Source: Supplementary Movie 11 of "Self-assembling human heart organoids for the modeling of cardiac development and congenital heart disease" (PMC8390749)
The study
The authors grow three-dimensional heart organoids from human pluripotent stem cells, as aggregates in round-bottom wells, using timed activation and inhibition of Wnt signalling. They then examine the organoids' cell types, structure and function.

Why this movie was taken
It is part of the functional tests. A live, whole organoid was made from a human induced pluripotent stem cell line expressing GCaMP6f, a fast calcium indicator that fluoresces more brightly when calcium in the cells rises. It is shown as a single greyscale panel. Recordings were made on an inverted fluorescence microscope at 10 frames per second; the related figure uses organoids after about two weeks of differentiation, and the age of this one is not stated separately. Many frames in the file are repeats, and no clock is printed, so the playback speed is uncertain. The white bar at lower right is presumably a scale bar; its length is not given.

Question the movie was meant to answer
Does the calcium signal in the organoid change over time, and if so, where and with what timing?

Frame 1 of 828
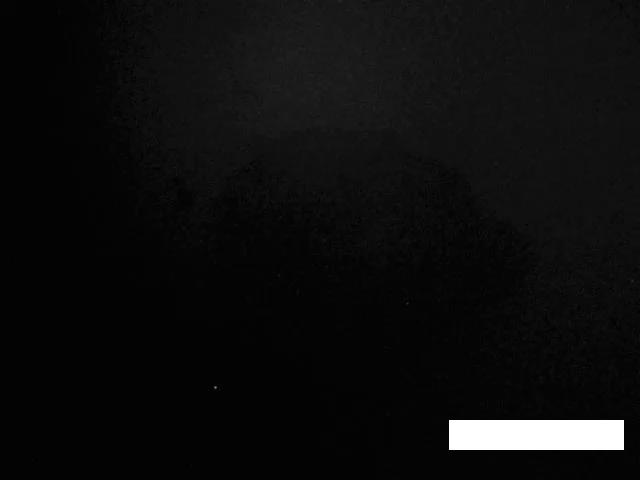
The organoid is at low calcium, with its cardiomyocytes probably resting between beats: it shows no bright cells or patches of GCaMP6f, and its upper part looks slightly darker than the haze, which is brightest outside the tissue and is therefore mostly background. One frame cannot tell rest from a quiescent tissue, or from weak reporter expression, and the haze hides the true outline.

The study built these organoids by switching Wnt signalling on and then off, which steers pluripotent cells through mesoderm to heart lineages. Cardiomyocytes in such tissue normally sit among non-muscle heart cells. In immature human cardiomyocytes, the membrane can depolarise spontaneously; L-type channels then admit calcium, ryanodine receptors release more from the sarcoplasmic reticulum, and SERCA refills that store [PMC3069979]. The rise drives contraction, and the sodium–calcium exchanger also helps clear it. Gap junctions carry the depolarisation from cell to cell, so coupled muscle should flash almost together or as a fast wave.

GCaMP6f binds that free calcium and brightens, reporting the transient rather than voltage or force. The test is whether the signal rises and falls repeatedly, whether it involves the whole tissue or separate domains, and whether those domains keep a common rhythm. Each distinct image is held for three file frames, so intervals can be compared in frames; a beat rate needs the further assumption that no camera images were left out.

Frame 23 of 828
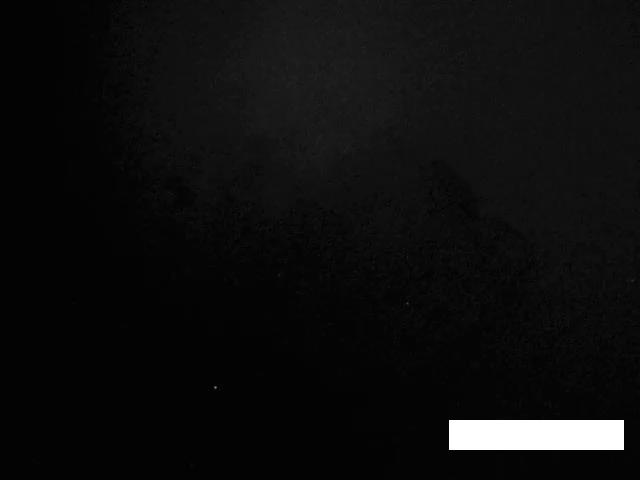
The organoid stays at low calcium until the end of this interval, when calcium begins to rise across all of its tissue. Through frame 19 GCaMP6f holds steady; at frame 23 it lifts above rest in the crescent of tissue along one edge and also in the main body, lower flank and side lobe, while the haze outside the organoid does not change. A rise inside the tissue alone argues against a general change in illumination.

The change is visually faint but far exceeds the variation among earlier frames. The likeliest source is cardiomyocytes starting a transient, with calcium entry triggering release from the sarcoplasmic reticulum. That distant regions lift within the same image already hints that they share a trigger, as gap-junction coupling would allow, but signal this weak cannot show which cells fired first. A continued rise and then a fall are needed to confirm a transient.

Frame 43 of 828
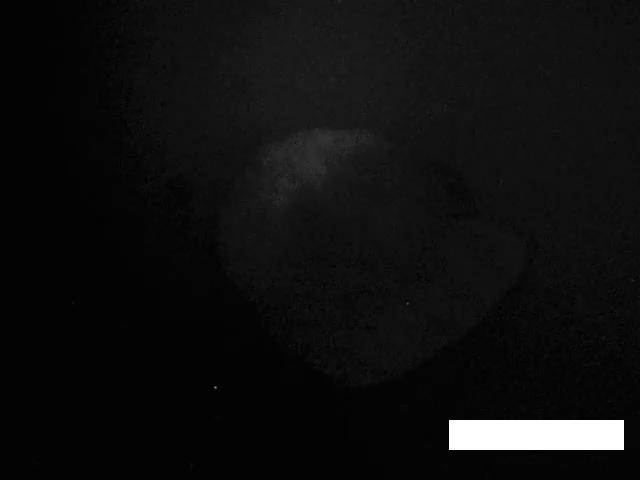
The organoid fires a calcium transient that involves its whole visible body, strongest in a crescent of tissue along one edge. GCaMP6f reveals the entire outline by frame 26, is brightest around frames 31–33, then fades. By frame 43 the crescent still looks brightest but keeps only about 40% of its own peak rise, while the main body, lower flank and side lobe keep just over half of theirs. A rise faster than the fall fits rapid calcium entry and ryanodine-receptor release, then slower clearance by SERCA and sodium–calcium exchange, with the indicator's own unbinding adding some lag.

The main body and side lobe rise with the crescent, as expected of gap-junction-coupled muscle. They then stay raised slightly longer in proportion, so their signal cannot be merely light scattered from the crescent. The crescent probably holds more cardiomyocytes, more reporter, or tissue nearer focus, and its brightness alone does not make it the origin. No travelling front can be seen by eye.

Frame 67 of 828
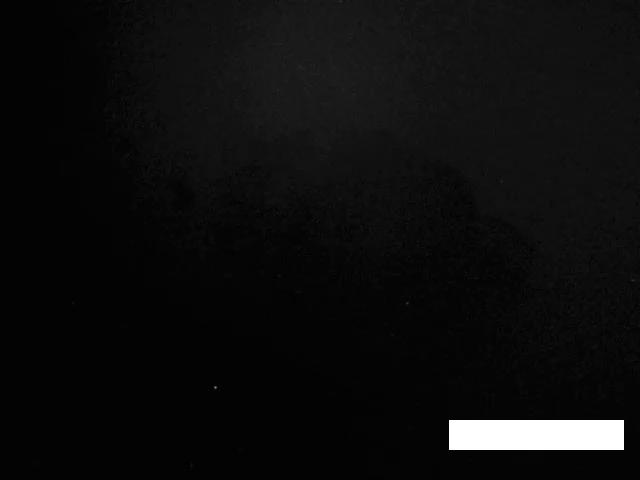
The organoid completes its first transient and returns almost to resting calcium, with its muscle entering a pause between events. GCaMP6f fades in every region together: at frame 49 the body, flank and side lobe keep about a quarter of their peak rise and the crescent about a fifth, at frame 61 all keep only about 4–6%, and by frame 67 only 2–5% remains. The fall to a tenth of peak takes some 22–27 frames, against about 6 for most of the rise. SERCA and sodium–calcium exchange are probably restoring the resting level, with indicator unbinding shaping part of the tail.

The crescent remains visible longest only because it started brighter. Measured against its own peak its transient is the shorter one, about 17 frames wide at half height compared with about 19 elsewhere, because it turns down sooner. Its cells may remove calcium or repolarise slightly earlier, or tissue at different depths may be blurred together elsewhere. The near-complete return confirms a reversible calcium event rather than drift in illumination, but rhythm awaits a second one.

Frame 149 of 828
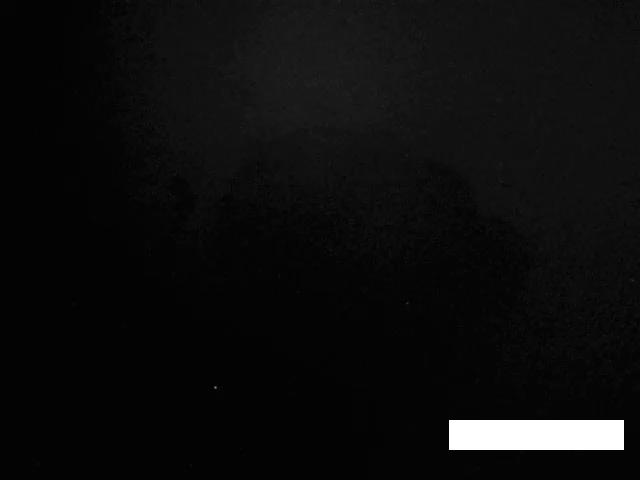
The organoid stays in its low-calcium pause, with no sign that its muscle is firing again. GCaMP6f shows no rise in the crescent, main body or side lobe; the dim tissue still stands dark against background haze, and its small variations come and go like noise. The first transient took about 45 frames from first rise to near rest, so another of similar size and duration should have been caught here, though a very brief or weak local event could be missed.

The pause since calcium settled now exceeds 80 frames, nearly twice as long as the transient. The decay ended long ago, so slow calcium removal is unlikely to be setting this delay. The cells are more probably waiting for a spontaneous depolarisation to reach threshold, through pacemaker currents or gradual sarcoplasmic-reticulum calcium release coupled to sodium–calcium exchange. Neither can be seen here, and the first event could still prove isolated rather than part of a rhythm.

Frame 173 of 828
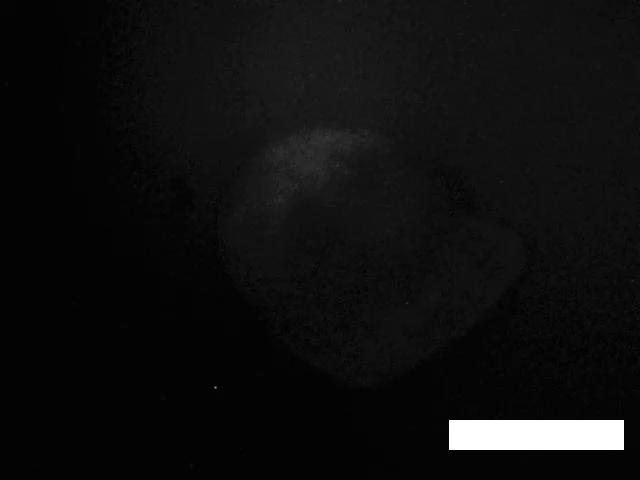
The organoid fires a second whole-body calcium transient, so the first was not an isolated event. GCaMP6f is at rest at frame 149, raised in every region by frame 151, reaches its peak at about frame 161, then fades. At frame 173 the crescent keeps about 40% of its peak rise and the rest of the organoid about half, so all of it is midway through recovery even though only the crescent still looks bright.

The two rises lie about 128 frames apart, which suggests a repeating cycle, but one interval cannot establish regularity. The same crescent is strongest again, with a dimmer pocket beside it, pointing to a fixed arrangement of muscle, reporter or focus rather than to chance local firing. A pacemaker group driving gap-junction-coupled cardiomyocytes would explain the repeat. Judged against each region's own peak, the crescent does not lead: in both events the central body and inner side lobe are slightly further along during the rise, by less than one distinct image. The crescent is therefore a poor candidate for the origin. The outline does not move clearly, leaving contraction unproven.

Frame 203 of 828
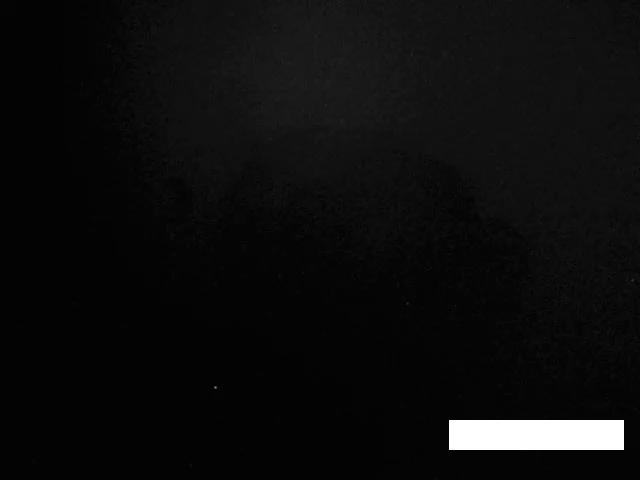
The organoid clears its second calcium transient and re-enters the low-calcium pause. GCaMP6f falls in all regions together: about a fifth to a quarter of the peak rise remains at frame 178, 12–19% at frame 183, 5–9% at frame 188, and nothing measurable by frame 203, where resting tissue beside the side lobe again stands dark against background haze.

From first rise to rest, this event lasted roughly 45–50 frames, close to the first one. That similarity suggests a stereotyped release-and-removal cycle, with SERCA and sodium–calcium exchange probably restoring calcium at much the same pace each time, although GCaMP6f's own kinetics also shape the tail. No region stays raised or fires again on its own, so there is no sign of an independent domain or a visible after-event. If the roughly 128-frame interval is a true rhythm, the next onset should come near frame 279.

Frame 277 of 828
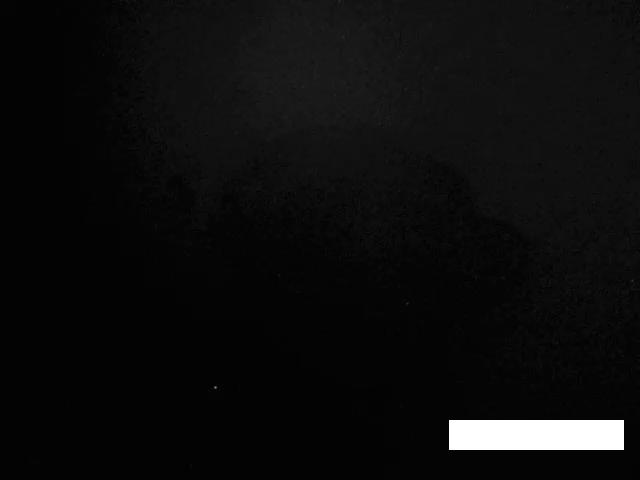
The organoid rests through this whole interval, its cardiomyocytes holding calcium low between events. GCaMP6f shows no rise in the crescent, main body or side lobe, and the dim tissue beside the side lobe keeps its dark edge against the background haze. Another transient of the usual duration would have been caught, though a very brief or weak local one could be missed.

The pause since calcium settled is now about 75–80 frames, close to the 80 or so that preceded the second event, so an onset near frame 279 remains possible but untested. The baseline has not crept up, so any slow depolarisation or small calcium leak bringing pacemaker cells toward threshold is too weak or too local to see here. The silence is shared by all regions, which fits one coupled tissue waiting on a common trigger, but shared silence alone cannot show coupling.

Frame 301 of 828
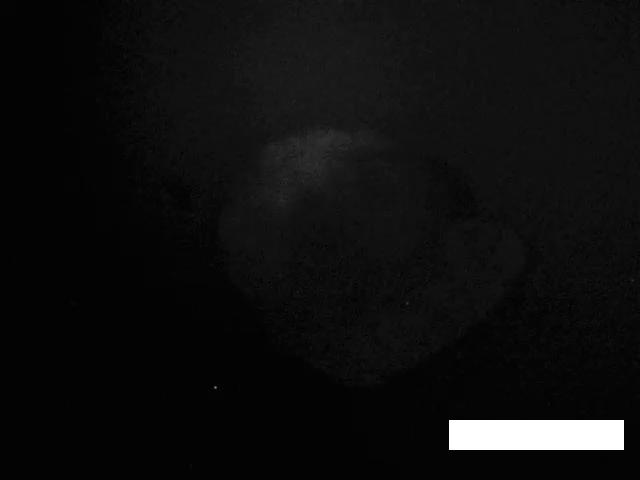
The organoid fires a third whole-body calcium transient almost when predicted, so its activity now looks rhythmic. GCaMP6f is at rest at frame 277 and raised to a quarter to a third of peak in every region at frame 281, against an expected onset near 279. The three rises are 128 and 128 frames apart at half height. Such even spacing favours a steady pacemaker process over chance firing, though whether a membrane or a sarcoplasmic-reticulum calcium clock drives it cannot be seen.

All regions join within one or two distinct images, as expected of gap-junction coupling, and peak around frames 287–290. Relative to its own peak, the crescent is not first: in all three events the junction of body and side lobe is ahead of it by about one file frame, while the organoid's lower tip trails. That small, repeated order suggests activity enters from the lobe side, though depth and scattered light could imitate so small a lead. Calcium then falls throughout; at frame 301 the crescent keeps about a third of its rise and the rest nearly half.

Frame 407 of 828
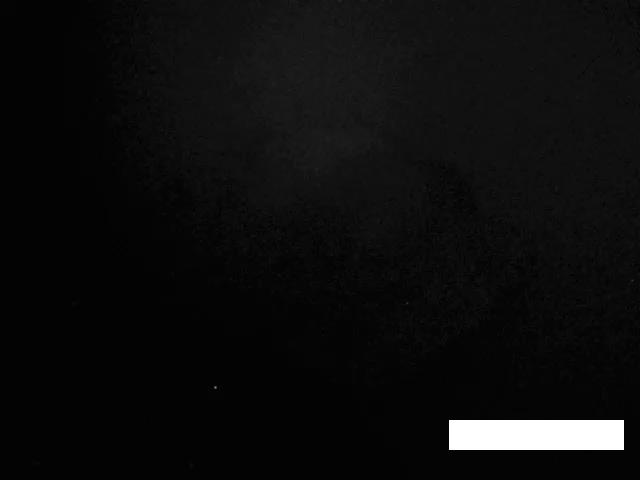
The organoid finishes its third calcium transient, rests, and starts a fourth on schedule. GCaMP6f is down to about 3–6% of its peak rise in every region by frame 319, so clearance again keeps its usual pace. All regions then stay low through frame 403.

At frame 407 signal is raised in the crescent, main body, flanks and side lobe together, to between a tenth and a fifth of their usual peaks, while the background outside does not change. This resembles the first image of earlier events. A transient already ending is ruled out, because the tissue was still at rest one or two images before.

This onset falls close to the expected frame 408, strengthening the case for a steady pacemaker. The rise involves the side lobe and main body at least as much, in proportion, as the crescent, which again suggests rapid coupling, probably through gap junctions, and gives no support to the crescent as the origin.

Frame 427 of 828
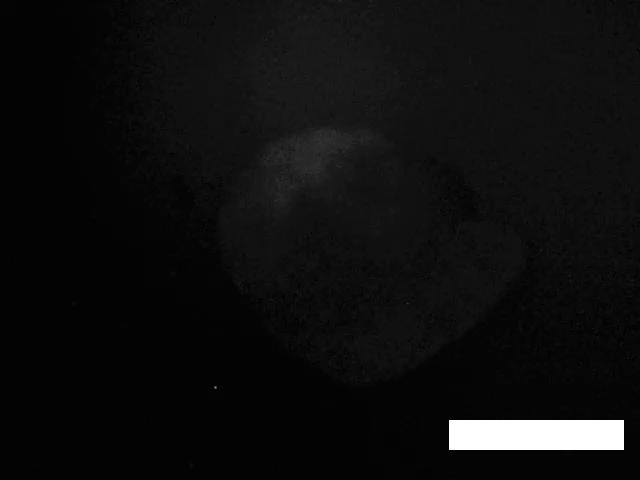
The organoid completes the rise of its fourth whole-body calcium transient and is now clearing it. GCaMP6f outlines the crescent, main body and side lobe by frame 410, is highest around frames 414–417, then falls everywhere. At frame 427 the crescent keeps nearly 40% of its peak rise and the other regions about half. This rapid rise and slower fall again fit fast calcium release followed by SERCA and sodium–calcium exchange.

The half-height of the rise is a better clock than the faint onsets: successive events are 128, 128 and 127 frames apart. The rhythm is therefore steady so far. A stable pacemaker driving gap-junction-coupled cardiomyocytes remains the likeliest explanation. The same slight order repeats, with the body–lobe junction ahead of the crescent by about one file frame, too small to be seen as a front by eye. The outline shows no clear contraction.

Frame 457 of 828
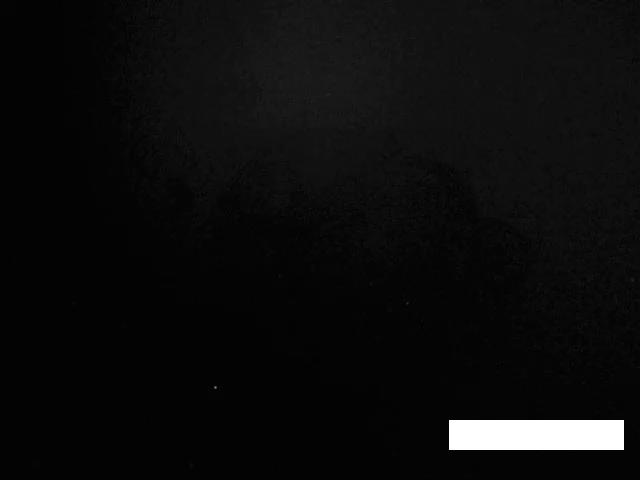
The organoid clears its fourth calcium transient and settles back into the low-calcium pause. GCaMP6f declines smoothly in every region: about a quarter to a third of the peak rise remains at frame 432, 11–19% at frame 437, 5–8% at frame 442 and 4–6% at frame 447. The signal is within 1–3% of rest soon after, and tissue beside the side lobe again stands dark against the haze.

The decline is close to exponential once under way, losing about two-thirds of what remains every 8 frames, as in the earlier events. Calcium removal, probably by SERCA and sodium–calcium exchange, therefore shows no slowing across four cycles, although indicator unbinding contributes to the tail. Only the crescent can still be made out by eye late in the fall, because it started brightest.

No region stays raised or fires separately. If the 128-frame rhythm holds, the next peak should come near frame 544.

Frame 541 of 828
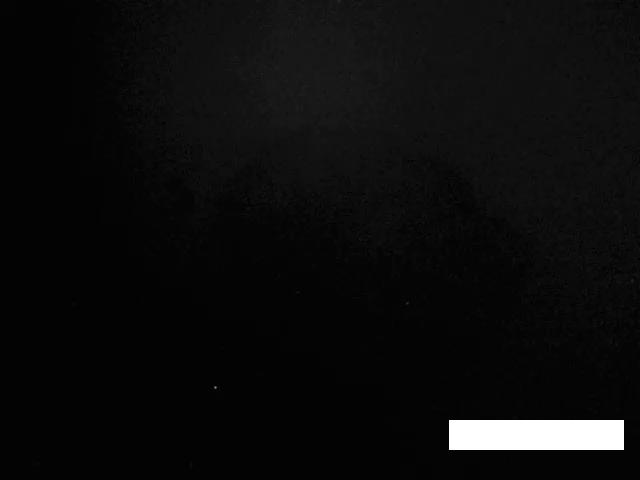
The organoid is still at or barely above rest, and its fifth transient is late. GCaMP6f stays low in the crescent, main body and side lobe until the last frame; at frame 541 the crescent and side lobe lift by about 2% of their usual peak rise, while the background does not, which may be the very foot of a new event. At the previous pace the first signal was due near frame 535, and by now the tissue should be almost at its peak. An event of the usual duration would not have slipped through unseen.

The delay is so far only several frames in a cycle of about 128, so it does not show that the pacemaker has stopped. Small beat-to-beat variation is normal in cardiac pacemaker cells, where the time to reach threshold depends on membrane currents and sarcoplasmic-reticulum calcium release; human stem-cell-derived cardiomyocytes show such variability in culture [PMC6773847]. A weaker pacemaker or failed propagation could also explain it. Uneven repetition of frames cannot, because every distinct image is held for the same three file frames.

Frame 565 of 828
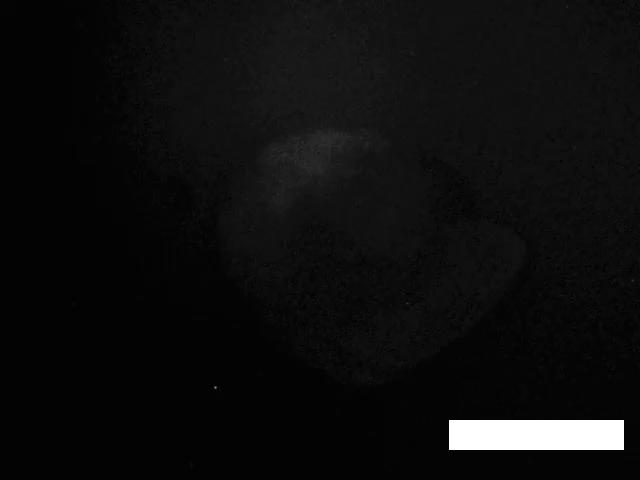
The organoid fires its fifth whole-body calcium transient, late but otherwise like the others, so the pacemaker had not stopped. GCaMP6f is barely above rest at frame 541, raised to a third or more of peak in the crescent, main body and side lobe at frame 545, highest around frames 551–554 and falling everywhere by frame 557. At frame 565 the crescent keeps about a third of its peak rise and the other regions just over two-fifths.

The rise comes about 137 frames after the fourth, against 127–128 for earlier cycles, a delay of about 7%. The peak height and the width at half height are unchanged, so the extra time lies in the pause, probably in a slower approach to threshold.

Failed propagation now looks unlikely: no clear local rise preceded the event, and all regions joined within about one distinct image, as gap-junction coupling would allow. The body and lobe again reach half their peak slightly before the crescent, by a fraction of one image.

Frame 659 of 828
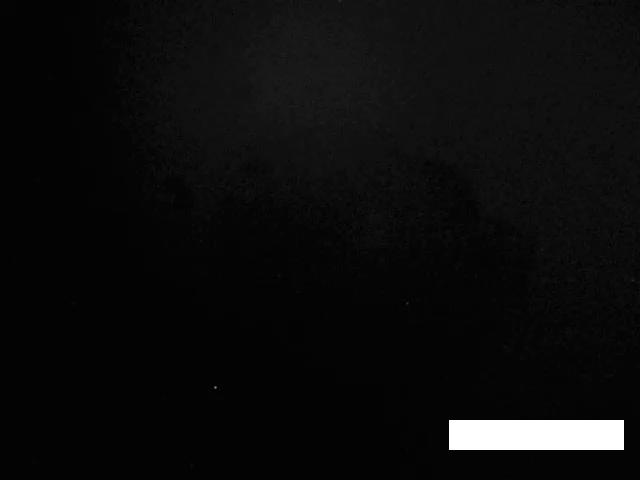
The organoid clears its fifth calcium transient and returns to the low-calcium pause. By frame 581 GCaMP6f keeps only 4–7% of its peak rise in every region, and by frame 596 about 2% or less. From then on nothing rises clearly above the usual noise, and tissue beside the side lobe again stands dark against the haze. The fall to a tenth of peak takes about 21–27 frames, as before. This supports the view that the late beat came from a longer pause, with no slowing of calcium removal by SERCA and sodium–calcium exchange.

No extra beat of the usual length follows the delayed one, though a brief or weak local event could be missed. The silence at frame 659 is not overdue. If the delay was a single fluctuation in the pacemaker's approach to threshold, the next peak should come near frame 680; if the pacemaker has slowed, nearer 690.

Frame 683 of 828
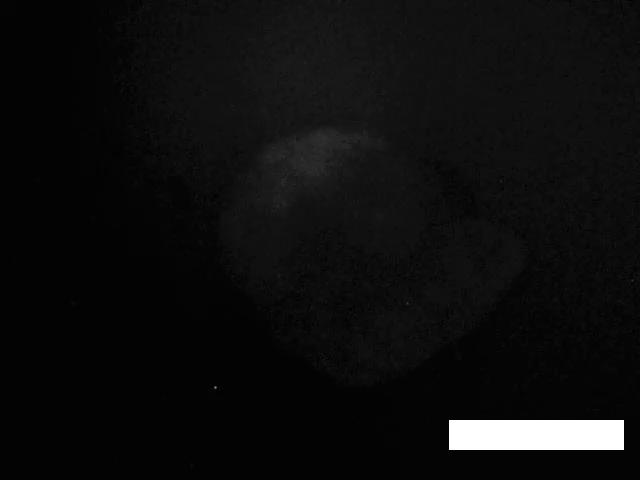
The organoid fires its sixth whole-body calcium transient, earlier than either of my predictions, and is now clearing it. GCaMP6f is at rest at frame 659, raised to a fifth or more of peak in every region at 663, near its peak at 667–671, then falls everywhere. At frame 683 the crescent keeps about 37% of its peak rise and the rest nearly half, so the shape and the pattern of regions repeat.

The rise comes only about 118 frames after the fifth, yet 255 after the fourth, almost exactly two cycles of 128. The late beat was therefore followed by a short interval that restored the original schedule. A pacemaker reset by the late beat should have stayed shifted, so a single slow approach to threshold explains this less well. Frame repetition does not explain it: every distinct image is held for three file frames, and images lost in a pause could shorten an interval but not lengthen the one before. An unseen pacemaker may have kept time while the fifth response was delayed, or two random fluctuations may have happened to cancel.

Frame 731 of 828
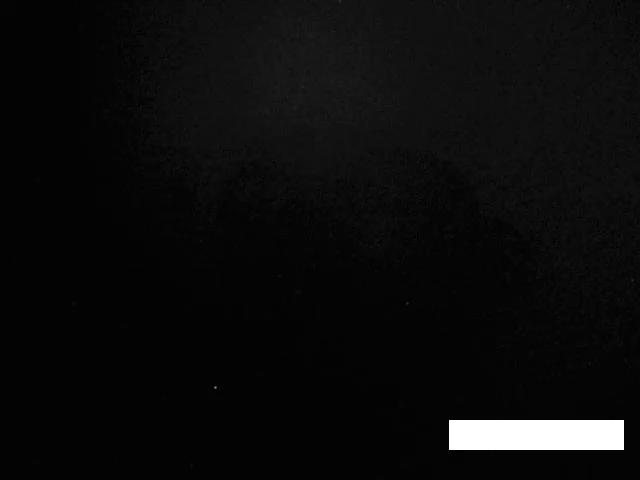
The organoid clears its sixth calcium transient and returns to the low-calcium pause, so the early beat was followed by an ordinary recovery. At frame 691 GCaMP6f keeps 10–18% of its peak rise in all regions, at frame 699 about 4–7%, and at frame 707 no more than 2%. Nothing exceeds the usual noise after that to frame 731, and tissue beside the side lobe again stands dark against the haze. The fall to a tenth of peak takes about 21–25 frames, as before, so SERCA and sodium–calcium exchange probably kept their pace although this cycle was shorter.

No extra transient of usual length appears, and no region stays raised, giving no sign of calcium overload or an independent rhythm. Silence now is expected. A return to the 128-frame rhythm predicts a peak near frame 797; one nearer 787 would favour continued faster firing.

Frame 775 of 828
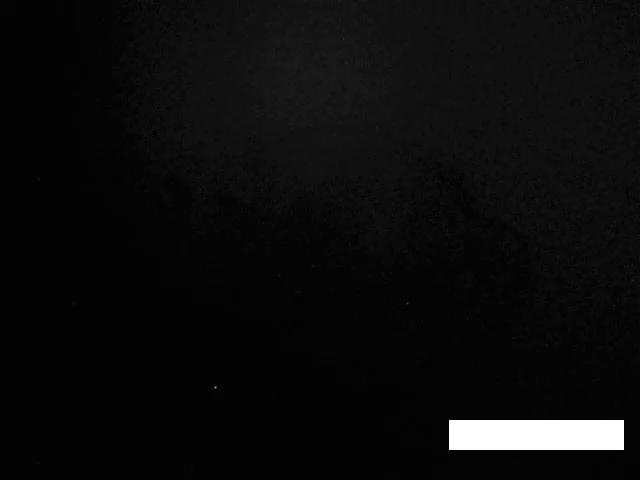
The organoid rests in its low-calcium pause until the end of this interval, when its seventh transient begins. GCaMP6f shows no rise beyond noise in the crescent, main body or side lobe until frame 772. At frame 775 it lifts by about 1–4% of its usual peak rise in all of these regions at once, softening the edge beside the side lobe, while the background outside stays unchanged. The lift is too small to judge securely by eye, but it is several times the frame-to-frame noise and confined to the organoid.

This favours one of the two predictions. In earlier cycles the first trace came roughly 8–11 frames before the peak, so a peak near 785 is likely, close to the 787 expected from continued faster firing and earlier than the 797 of the 128-frame rhythm. That distant regions lift in the same image again suits coupled cardiomyocytes released by a common pacemaker, whose own approach to threshold this calcium signal does not show.

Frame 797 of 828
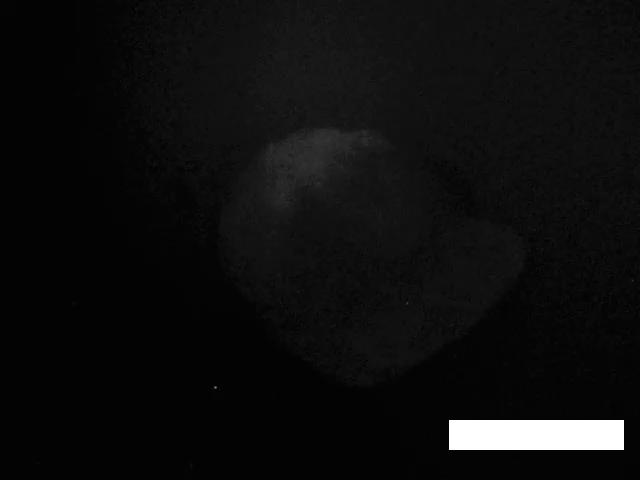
The organoid fires a seventh whole-body calcium transient, sooner than the 128-frame rhythm predicted, and is now clearing it. GCaMP6f, just above rest at frame 775, reaches 37–50% of peak in every region at 779, about 80% at 782, is highest around 785–788 and falls everywhere by 790. At frame 797, where that rhythm placed the peak, the crescent keeps just under half of its rise and the body and lobe just over half.

The rise comes about 116 frames after the sixth, a second consecutive short interval, so the sixth beat's return to the original schedule now looks coincidental. A hidden clock keeping strict time is weakened; the pacemaker's approach to threshold probably varies from beat to beat, or its rate has increased. The response itself stays stereotyped, with the same height, the same width and regions joining within about one distinct image, consistent with a variable trigger feeding gap-junction-coupled cardiomyocytes.

